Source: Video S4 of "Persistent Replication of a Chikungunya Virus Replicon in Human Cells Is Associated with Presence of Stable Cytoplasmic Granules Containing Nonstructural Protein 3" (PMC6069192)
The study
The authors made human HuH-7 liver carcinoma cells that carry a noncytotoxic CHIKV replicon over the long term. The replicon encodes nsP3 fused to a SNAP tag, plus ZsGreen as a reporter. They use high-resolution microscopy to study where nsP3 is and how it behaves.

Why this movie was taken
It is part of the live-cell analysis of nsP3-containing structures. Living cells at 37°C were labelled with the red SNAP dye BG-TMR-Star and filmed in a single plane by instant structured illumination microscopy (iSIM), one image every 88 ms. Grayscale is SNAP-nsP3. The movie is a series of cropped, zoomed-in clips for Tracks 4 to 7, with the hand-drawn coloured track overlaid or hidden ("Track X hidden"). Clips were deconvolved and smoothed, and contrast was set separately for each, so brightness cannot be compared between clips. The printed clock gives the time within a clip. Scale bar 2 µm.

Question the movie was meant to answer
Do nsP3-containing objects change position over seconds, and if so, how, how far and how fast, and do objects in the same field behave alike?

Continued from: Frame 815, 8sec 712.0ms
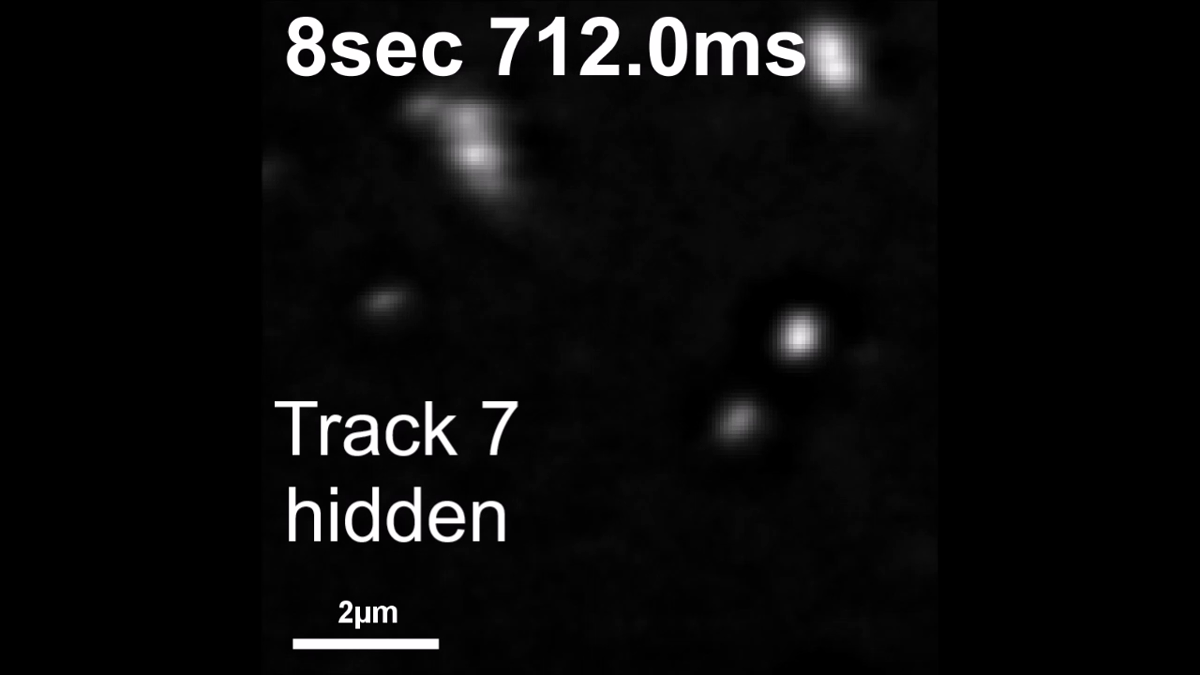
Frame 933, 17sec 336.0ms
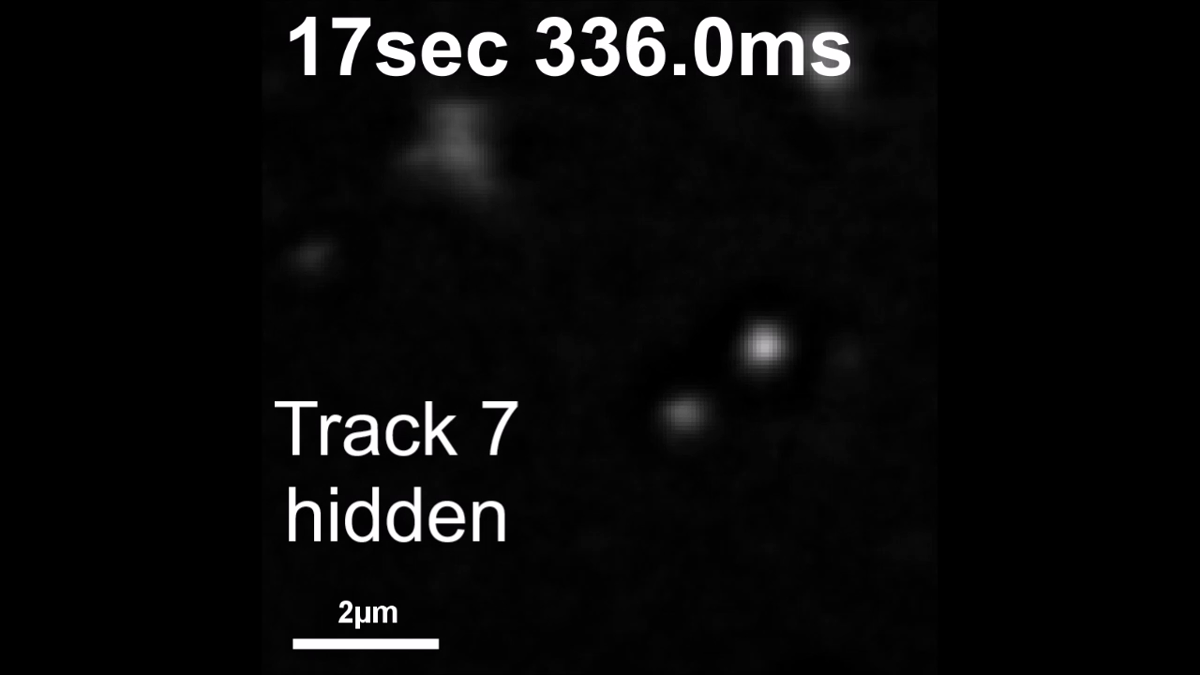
The uncovered nsP3 punctum drifts a little farther from its former partner and then settles, so the final stall belongs to the structure itself. It moves about 0.7 µm, fastest at roughly 0.2 µm/s until 11.4 s, then stays within about 0.15 µm after 12.9 s, consistent with a tether or loss of its motor.

The partner stays put until 11.4 s, then creeps 0.5 µm the same general way. Their gap widens to about 1.7 µm and closes to 1.4-1.5 µm without rejoining. Because they move at different times, a rigid link between them is unlikely.

The isolated punctum, roughly 5 µm away, makes its main move, about 0.8 µm, over the same seconds as the tracked punctum and in a similar direction. Local flow or a shared moving scaffold could therefore explain this slow last leg, weakening the motor reading here, though not for the faster departure.

The multi-part cluster's faint side lobe shifts along its flank, suggesting rearrangement of subunits. The cluster fades much more than the partner body over the same seconds, so it is probably tilting or sinking out of focus, which could also produce the apparent rearrangement.

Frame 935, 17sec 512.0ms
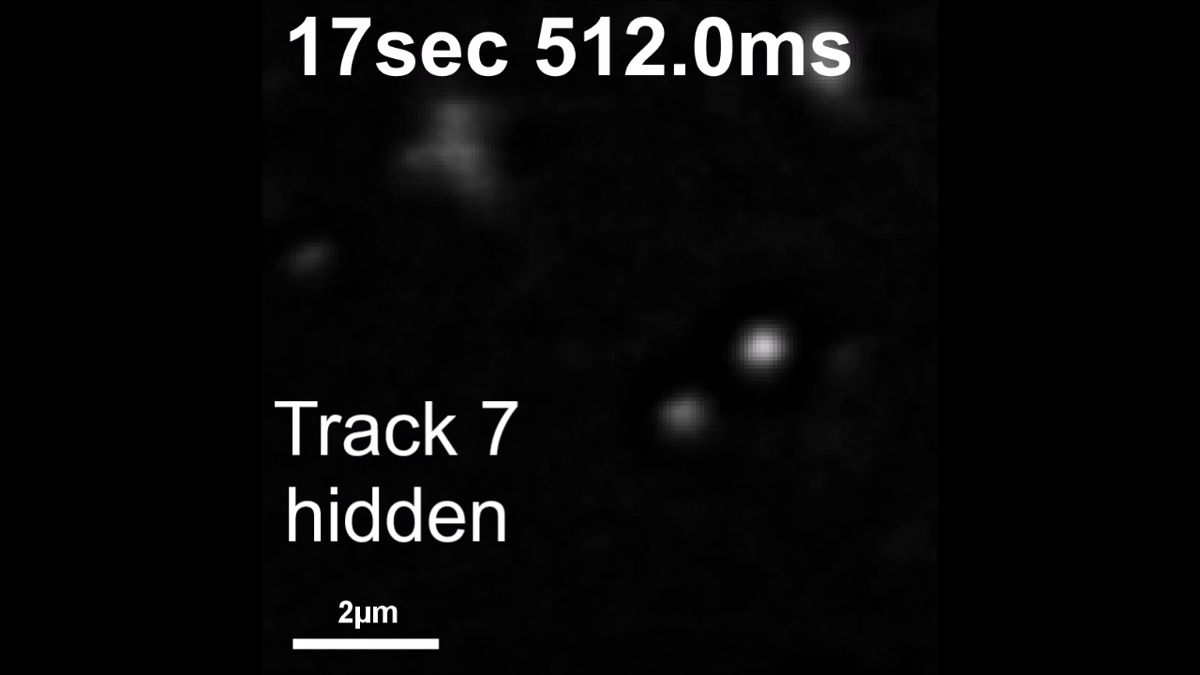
The Track 7 punctum ends the clip still stalled and still separate from its former partner. In 0.18 s, two camera frames, neither moves more than about 0.02 µm, and they remain roughly 1.4-1.5 µm apart; a run at Track 4's speed would have covered about 0.5 µm. A slow pull would be lost in the jitter, so the case for a tether or a lost motor still rests on the preceding seconds of confinement. The slight brightening of both bodies and the changed outline of the hazy multi-part cluster are within frame-to-frame flicker and do not show nsP3 gain or rearrangement.

Across the clips, then, nsP3 bodies do relocate over seconds, but not alike: one makes a fast run of about 11 µm, others move 1-2 µm slowly and intermittently, and others stay nearly fixed. Motors probably drive the fast run, while local flow may contribute to slow movements; with no filaments labelled or disrupted here, the tracks remain inferred.

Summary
HuH-7 cells carrying the CHIKV replicon hold nsP3 in compact bodies, small puncta and a diffuse cytoplasmic pool. The bodies may be replication complexes, granules or both, since only nsP3 is labelled; in earlier work with this tagged replicon, small nsP3 granules near the top or bottom of the cell were associated with double-stranded RNA, whereas intracellular rod-like clusters rarely lay beside it (PMC5515888). Three clips show them moving differently.

In the first, the Track 4 punctum leaves the side of a large body and runs about 11 µm, apparently outward, at 2-3 µm/s, probably carried by a motor on a microtubule. It arrests near 4.0-4.1 s and jiggles within 0.2 µm until about 7.7 s. Neighbours creep in episodes, several of them along the margin, or stay fixed.

In the second, the Track 5 and 6 puncta approach, overlap from 4.2 to 4.9 s, turn around each other and stay within about 0.75 µm until the end. As linked by the authors, one travels about 2.1 µm while the other stays local.

In the third, the Track 7 punctum stays docked for about 3 s, swings around its partner by 5.9 s, departs at about 0.5 µm/s and settles after 12.9 s.

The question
Yes, nsP3 objects change position over seconds, and they do not behave alike. The movie answers this clearly for how far, how fast and how varied, but only partly for how they move. Track 4 covers about 11 µm in 4 s; the hidden-overlay frames from 88 ms to 4.488 s show the punctum itself, while the outermost margin body shifts under 0.1 µm. Tracks 5 and 6 (88 ms to 8.712 s) and Track 7 (0 to 17.512 s) show slow, intermittent movement of up to about 2 µm. Fast transport is probably motor-driven, but no filament, motor or cell edge is labelled, so neither the motor nor the outward direction is proved. Diffusion and local flow may contribute to slow movement, and a few selected tracks cannot show how common each mode is.

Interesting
First, Track 4 stops abruptly from full speed and stays where it stopped, suggesting capture, the end of a filament or loss of its motor. The stop is certain, its cause is not. Filming with labelled microtubules and a cell-edge marker, then adding nocodazole or inhibiting kinesin, would test this.

Second, Track 7 circles its partner before leaving, and the partner is elongated toward it as it goes, then rounds up. This suggests release of a docked neighbour from a soft or composite body more than simple budding, with moderate confidence, because the pair may have pivoted together. Fast volumetric imaging, and photobleaching one member while docked to look for nsP3 exchange, would separate these.

Third, the Track 5 and 6 puncta overlap for under a second and then keep company for about four more without stable fusion. They may be membrane-bound or solid-like bodies in loose contact, or lie at different depths; confidence is low, and identities could swap. Two-colour SNAP pulse labelling with 3D tracking would reveal contact and mixing, while G3BP and double-stranded RNA markers would show whether fusion behaviour differs between granules and replication complexes.

